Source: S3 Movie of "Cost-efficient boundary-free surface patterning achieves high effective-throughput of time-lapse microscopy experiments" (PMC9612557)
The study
The authors use a reusable PDMS stencil with laser-cut holes (about 250 µm) to coat glass with round zones of laminin (high adhesion), surrounded by biotinylated BSA (low adhesion). The stencil is removed before cells are plated, so there are no physical walls. They test the surface with mouse embryonic stem cells in long recordings.

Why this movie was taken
It is the example recording on the patterned surface. The cells are Brachyury-GFP E14 mouse embryonic stem cells carrying H2B-mCerulean, a CFP label of the nucleus; its brightness differs between cells. The grey image appears to be this CFP channel, taken every 15 min with a 60x oil objective. The drawn circle marks the laminin zone. Cells were plated at about 1-2 per zone, 2-3 h before imaging. The printed clock runs from 0 to 112.5 hr. The paper gives a camera pixel size of 216.7 nm (field about 222 µm wide if it applies here); there is no scale bar. Whether this dish was in differentiation medium is not stated.

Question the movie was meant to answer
Where are the cells and their descendants relative to the circled zone and the field of view over several days?

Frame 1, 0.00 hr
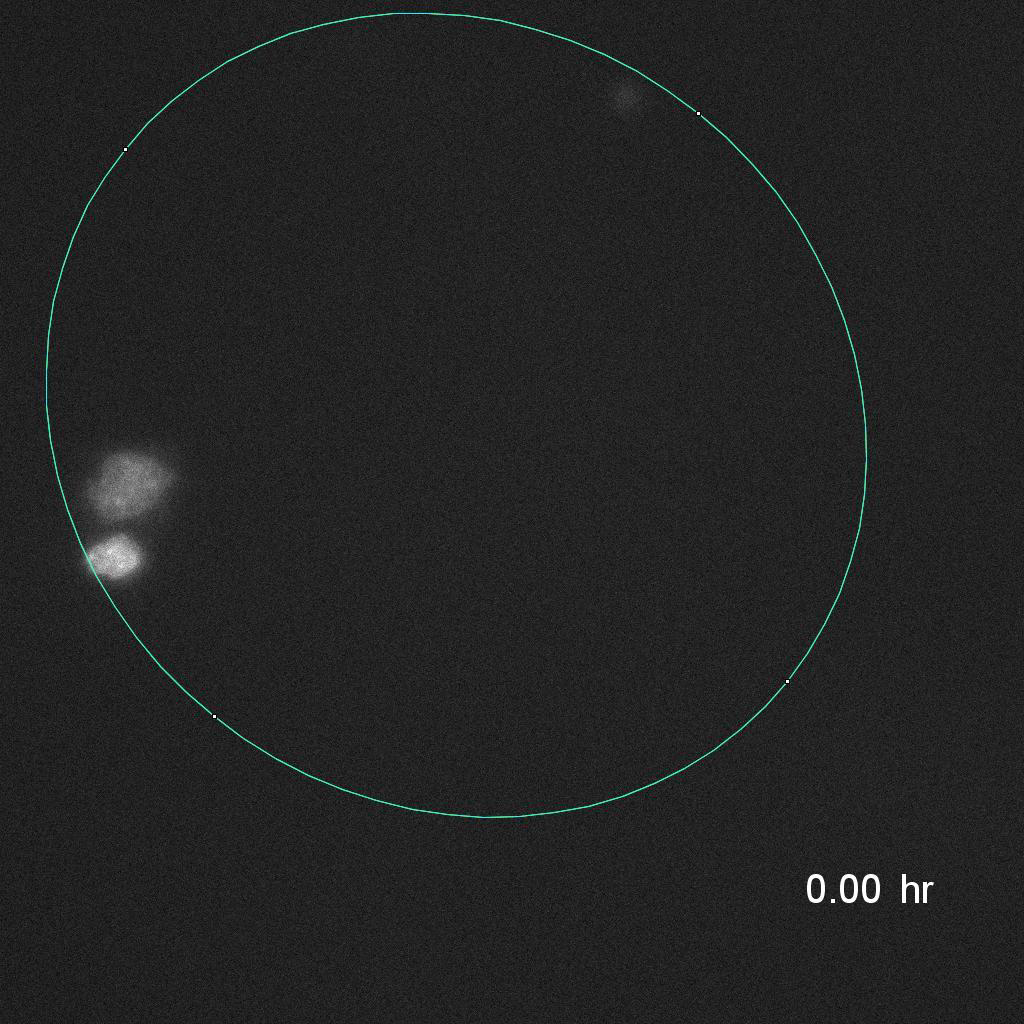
Mouse embryonic stem cells hold onto laminin through integrins, mainly α6β1 in other work, and use that grip to spread, crawl and survive. Biotinylated BSA offers integrins little to bind, so a cell reaching the zone's edge should lose traction there, although no wall stops it. E-cadherin normally holds daughter cells together as colonies, and these cells typically divide about every 12-15 h, so over 112 h a founder could leave many descendants. H2B-mCerulean sits in chromatin and passes to both daughters, which makes nuclei traceable through mitosis; cell bodies, adhesions and Brachyury-GFP are not visible here. The test is whether the adhesion difference alone keeps a motile, growing family in the zone and in view.

At the start, two founders lie side by side just within the laminin border, the brighter one touching it, and most of the zone is empty. Both nuclei look like interphase, with no condensed chromosomes. The dimmer nucleus is broader and blurred, so it probably sits higher, perhaps in a cell not yet flattened 2-3 h after plating. They could be sisters or chance neighbours. A very faint spot near the far border may be a weakly expressing or out-of-focus cell, or debris.

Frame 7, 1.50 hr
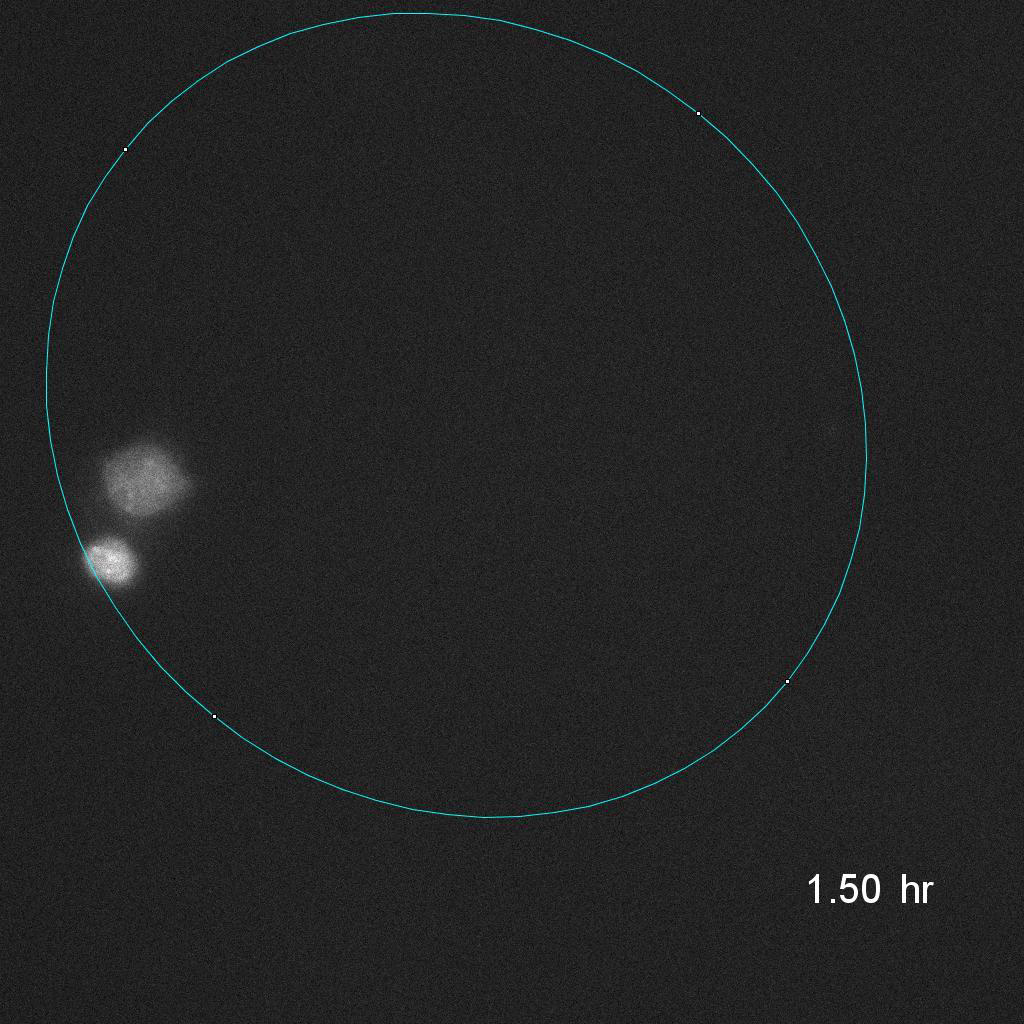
Both founders are holding their place at the laminin border, but they behave differently. The brighter cell stays anchored: its nucleus remains on the edge, shifting by about 1 µm (if the paper's pixel size applies), while its outline turns and changes shape from one time point to the next. Actomyosin pulling through new integrin contacts probably deforms it, since embryonic stem cell nuclei are known to be soft, though rolling of a still-rounded cell could look similar. The dimmer nucleus creeps about 3-4 µm into the zone, mostly in the second half of the interval, widening the gap between the two nuclei slightly. That is too small to show guidance by the border, and the nuclei alone cannot tell whether the cells still touch.

Neither nucleus condenses or divides. The faint spot near the far border was gone by 0.25 hr, so it was probably debris or a barely attached cell that drifted away, not a third founder.

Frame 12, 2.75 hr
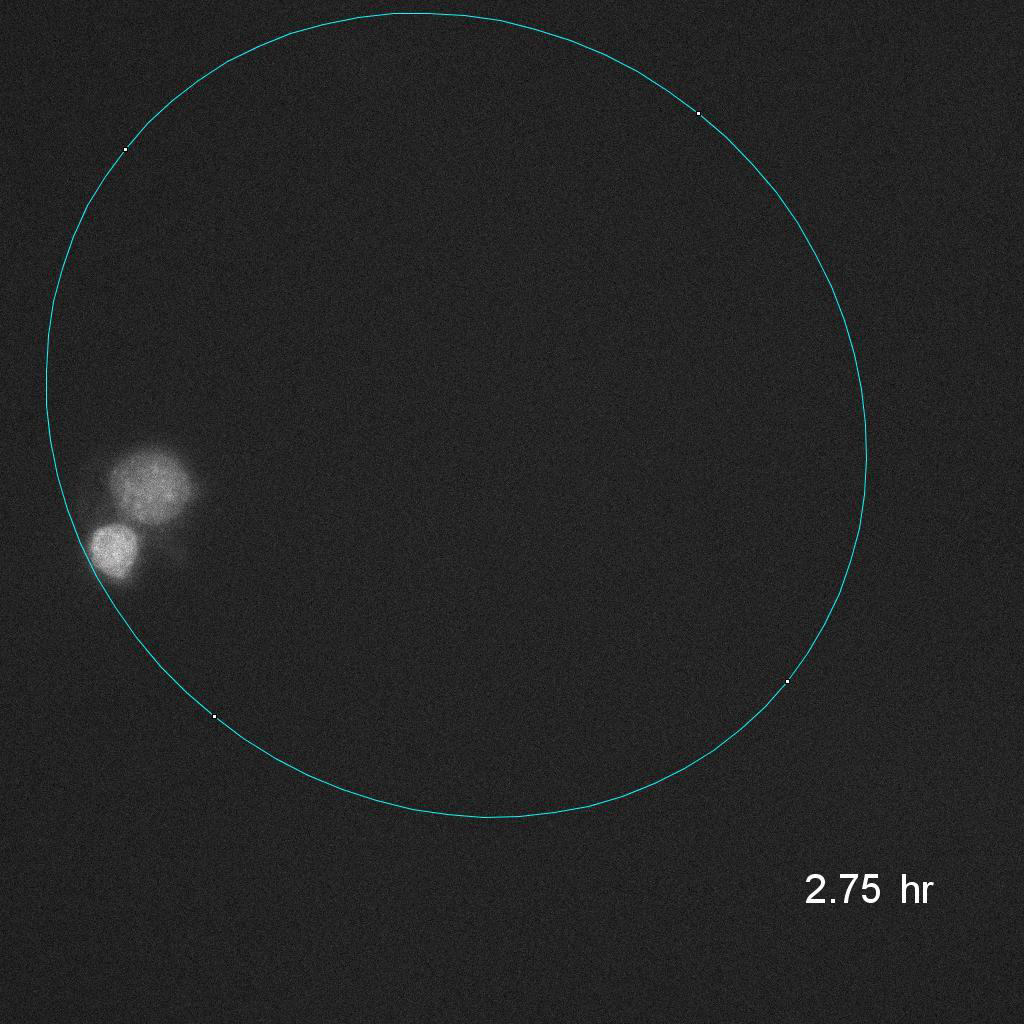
The two founders are drawing together again, reversing the slight separation of the previous interval. Their nuclear centres close by about 3 µm (paper's pixel size assumed), until the nuclei almost abut. Most of this comes from the brighter cell, whose nucleus slides along the border toward its neighbour after about 2.00 hr and now sits just inside the edge. The dimmer nucleus moves about 2 µm, partly toward it. Membrane contact with E-cadherin adhesion, pulled tight by cortical actomyosin, could do this, but so could two cells wandering independently on laminin.

The brighter nucleus is flattened at first, then turns and tapers away from its neighbour, so forces on this soft nucleus keep changing. The dimmer one loses much of its pointed corner and shows clearer bright foci, probably chromocentres of interphase chromatin. Neither divides. A very faint haze beside the pair from about 2.50 hr could be cytoplasm or out-of-focus debris; it is not an identifiable third nucleus.

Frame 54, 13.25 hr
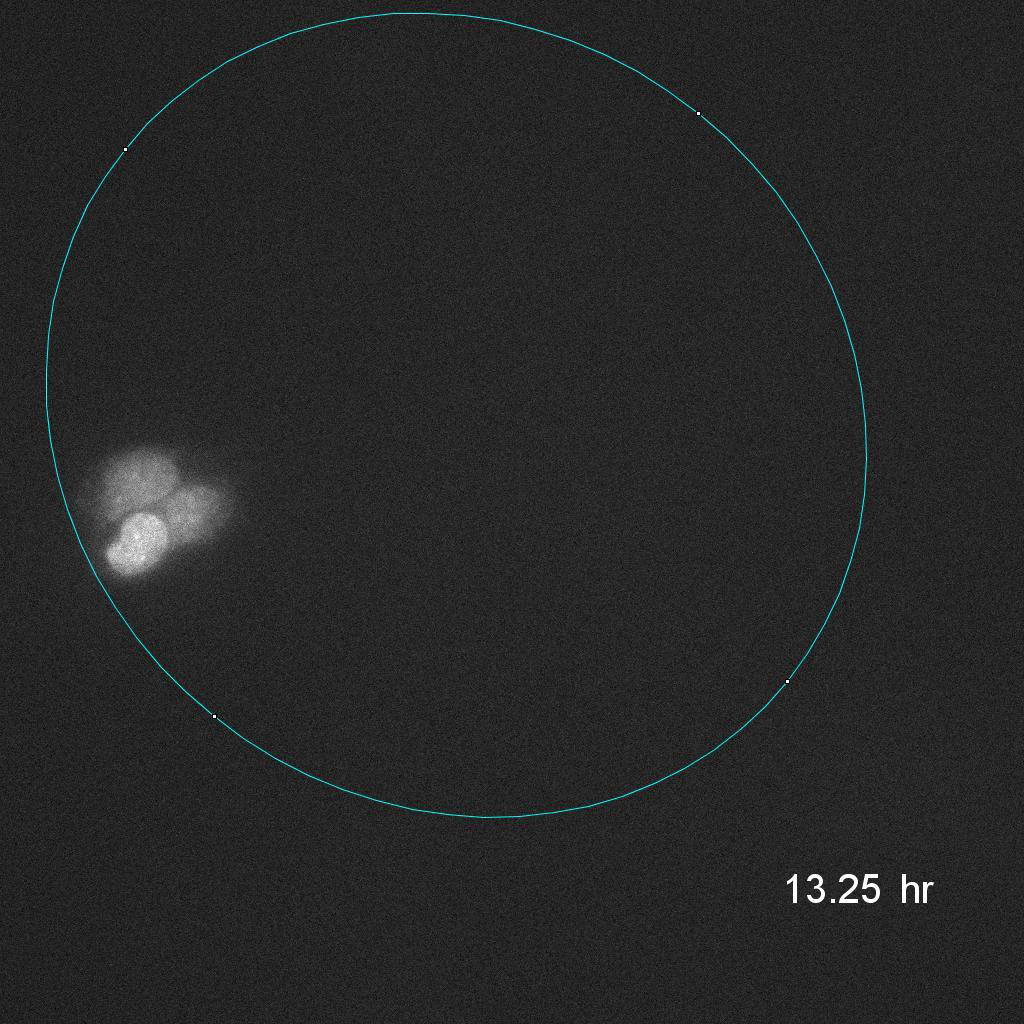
The dimmer founder has divided, and its daughters have drawn back into a tight cluster with the brighter cell. Mitosis is quick: chromatin condenses at 6.75 hr, lines up as a narrow plate at 7.00 hr, and by 7.25 hr forms two compact masses about 23 µm apart, 26 µm at 7.50 hr (paper's pixel size assumed). That founder's breadth may therefore have partly reflected duplicated DNA before division, not only height. Anaphase and spreading on laminin probably pushed the sisters apart, so that the outer one briefly touches the border. Their nuclei then enlarge and dim as chromatin decondenses, and the inner sister returns, halving the gap by about 11.25 hr. E-cadherin contacts tightened by actomyosin would explain this; the blurred, overlapping nuclei at 13.25 hr suggest cells piling into a small mound.

The brighter founder has not divided. Its larger nucleus, now notched but still one body, has shifted about 5 µm inward. All three cells end inside the zone, but cohesion could account for this without guidance by the border. The earlier haze was probably debris, since a similar faint spot lies apart from the pair at 4.50 hr, then disappears.

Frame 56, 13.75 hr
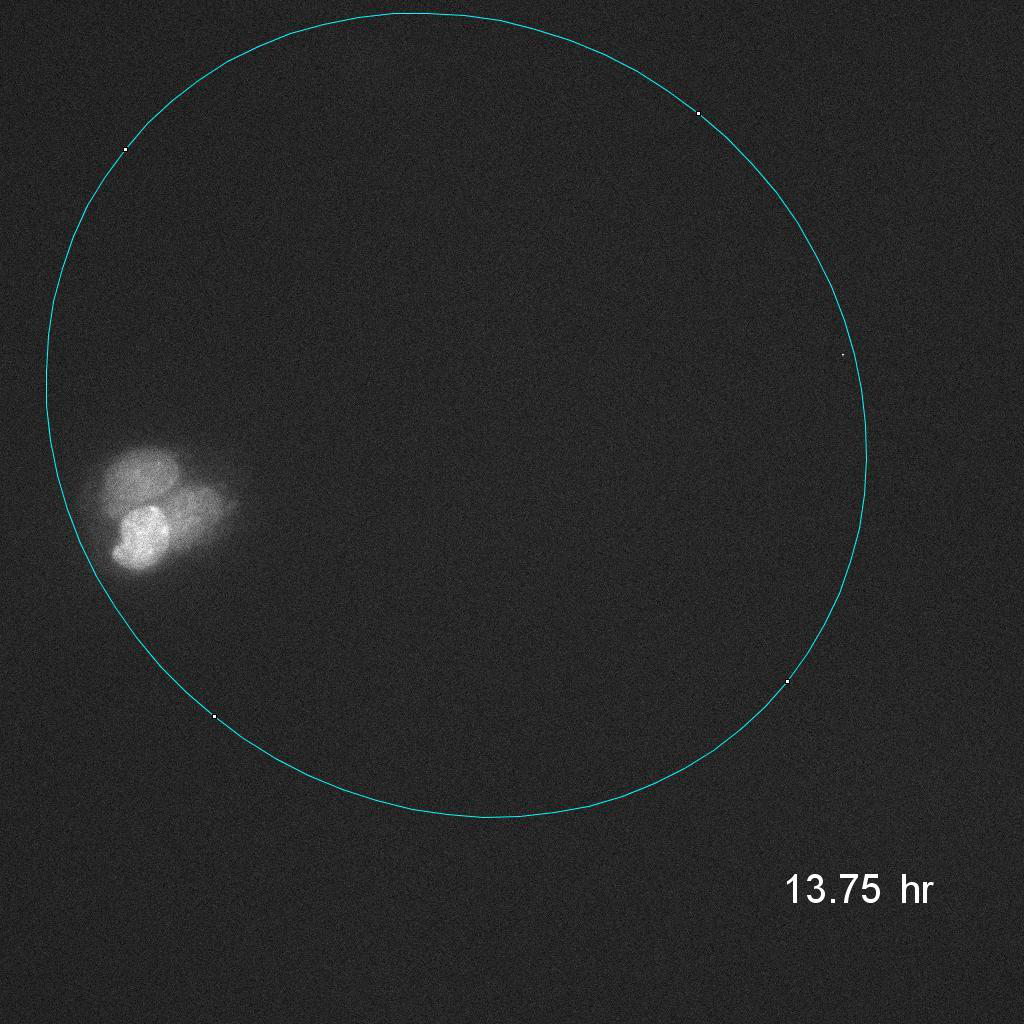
The three cells remain packed together just inside the laminin border, and the main change is that the undivided founder's nucleus is being reshaped as it edges into the cluster. This nucleus moves only about 1-1.5 µm away from the border (paper's pixel size assumed), in small steps, and comes to overlap the inner sister's nucleus more in projection. Its notch persists while the border-facing lobe shrinks to a small knob, still continuous with the main body. Actomyosin squeezing this soft nucleus, or pressure from its neighbours, could produce the lobe; so could rotation of an already irregular nucleus. The lobe is not a division: the chromatin keeps its scattered interphase foci and does not condense.

The sisters barely move, which fits cells held by mutual adhesion and by laminin. The overlap supports the idea of a small mound, but one focal plane cannot prove stacking. Half an hour this quiet says little about the border itself.

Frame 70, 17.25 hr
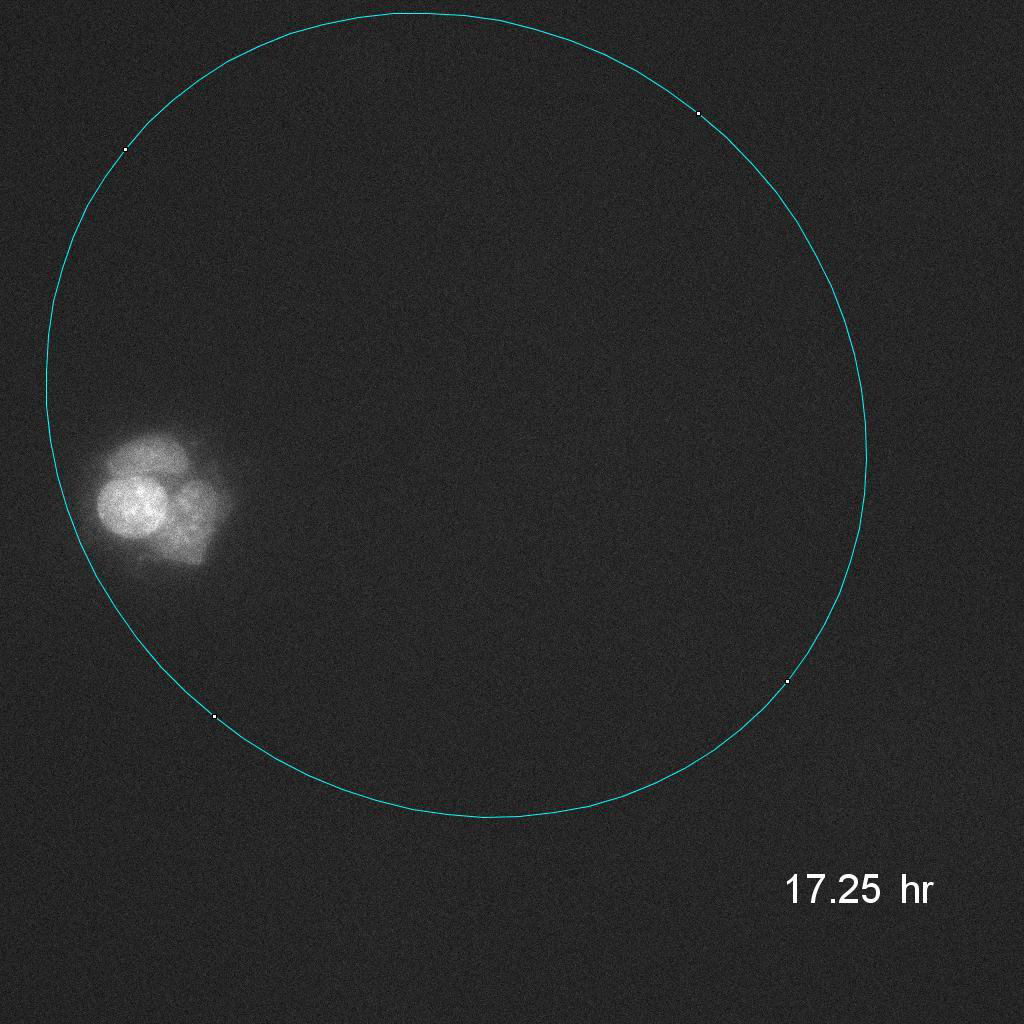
The three cells are rearranging as one cohesive group, and the undivided founder's nucleus is regaining a smooth shape. Its notch and knob merge back into the main body between about 14.25 and 15.00 hr, and it is nearly round by 16.00 hr. This supports earlier deformation of a soft nucleus, although turning could hide a lobe. The nucleus looks broader by the end, from flattening, or perhaps growth in S/G2 phase; its foci remain interphase-like, with no mitosis.

This founder's nucleus travels about 7 µm alongside the border (paper's pixel size assumed), without approaching it. The outer sister's nucleus becomes a cap against it, while the inner sister's shifts around the other side and lengthens into a point. Together the nuclei turn roughly 20-30° clockwise, probably because cells crawl on laminin while E-cadherin contacts hold them together; neighbour-by-neighbour sliding is also possible. The group stays inside the zone, but this turning could come from cohesion alone.

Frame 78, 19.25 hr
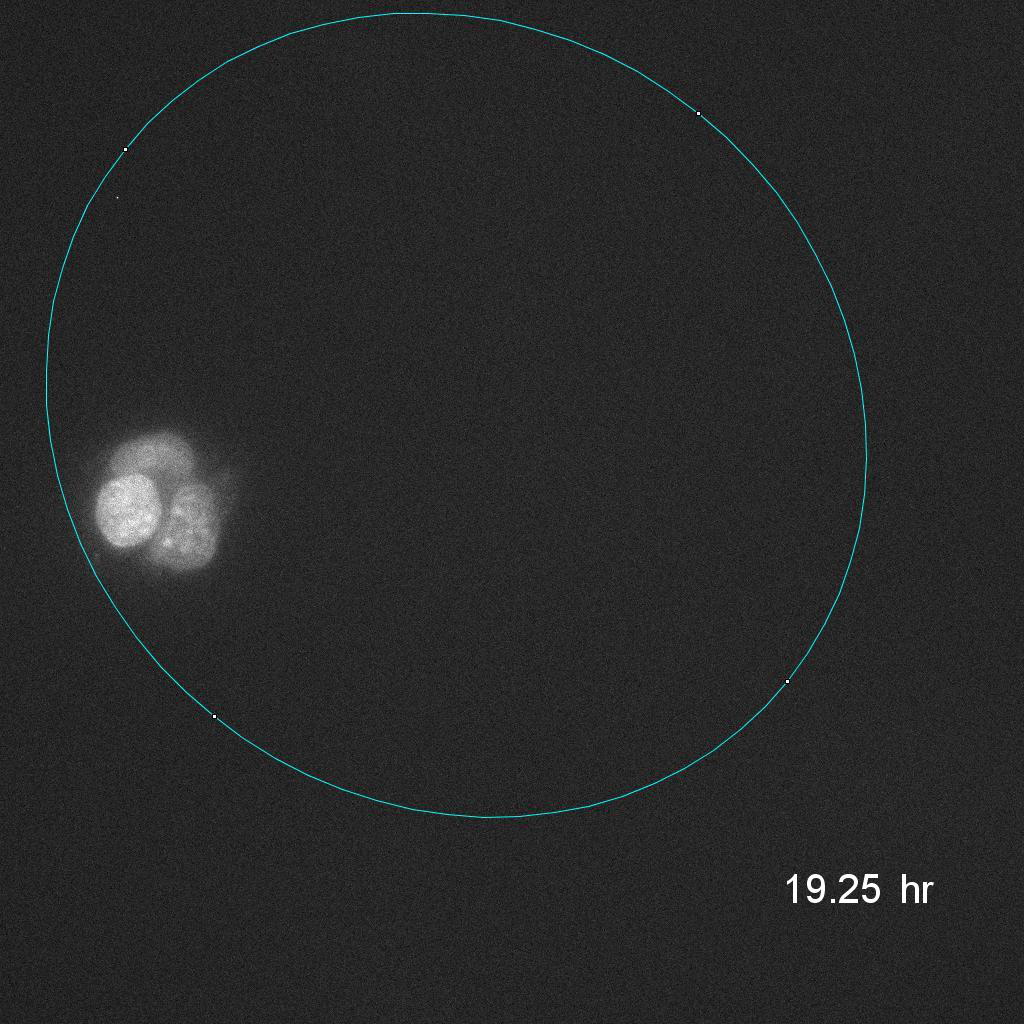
The three cells have stopped turning as a group and are settling into a stable arrangement, with the undivided founder against the border side and the sisters packed around it. The founder's nucleus moves only about 1 µm (paper's pixel size assumed), but its long axis swings from pointing across the zone to running roughly along the border and its contact with the inner sister, mainly between 18.25 and 19.00 hr. Changing tension at cell contacts could reshape this soft nucleus, though rotation of the cell would look similar. The inner sister's nucleus loses its pointed end by 18.00 hr, probably as local pulling relaxes. A clearer dark gap then separates it from the founder's nucleus, so the two now look more side by side than stacked.

The founder still shows no condensed chromosomes. With no division in over 19 h of recording, its cycle is longer than typical for these cells, perhaps slowed by plating stress. All three nuclei stay inside the border.

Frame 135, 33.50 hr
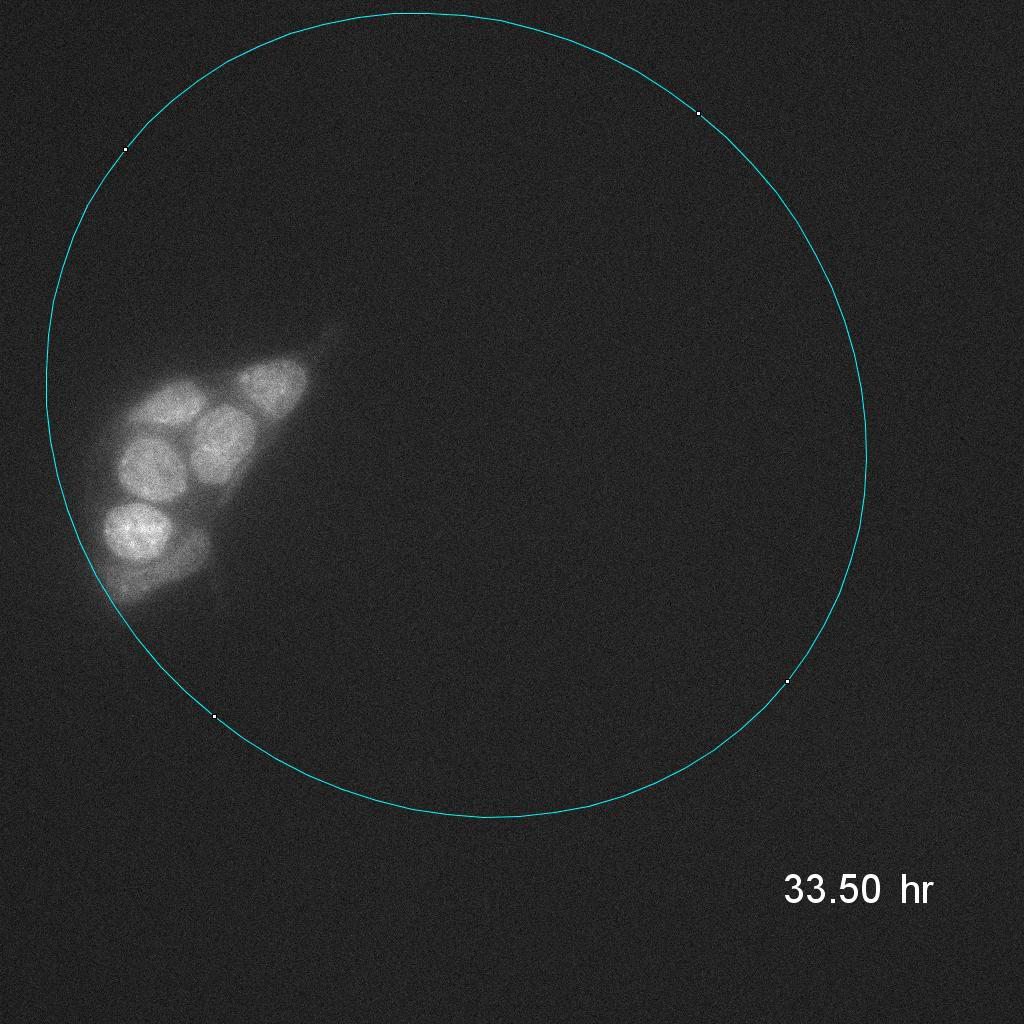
The long-delayed founder has finally divided, and the family has doubled from three nuclei to six. Its smooth nucleus is bright, clumped chromosomes by 20.50 hr; these gather near 21.00 hr, separate at 21.50 hr and round up as two bright daughter nuclei by 21.75 hr. The inner sister follows about 16 h after its own birth: its chromatin turns granular at 23.00 hr, forms a plate at 23.25 hr and gives two nuclei by 24.00 hr. The outer sister drops out of focus at about 22.25 hr and reappears as a smaller nucleus by 24.50 hr, making five; a sixth shows beside it by about 27-28 hr. It probably rounded up above the focal plane and divided there, unseen. Division in succession keeps the cells stacked in a mound meanwhile.

The compact mound then opens into an elongated group, about 30 to 65 µm long (paper's pixel size assumed), mostly after 28.75 hr. One inner cell stretches by 31.00 hr behind a faint, thin process pointing into the empty laminin, probably a protrusion gripping through integrins and tugging neighbours through E-cadherin. The dim cell at the other end reaches the border, but no nucleus clearly crosses it. Spreading inward fits the adhesion contrast, though crowding could also drive it.

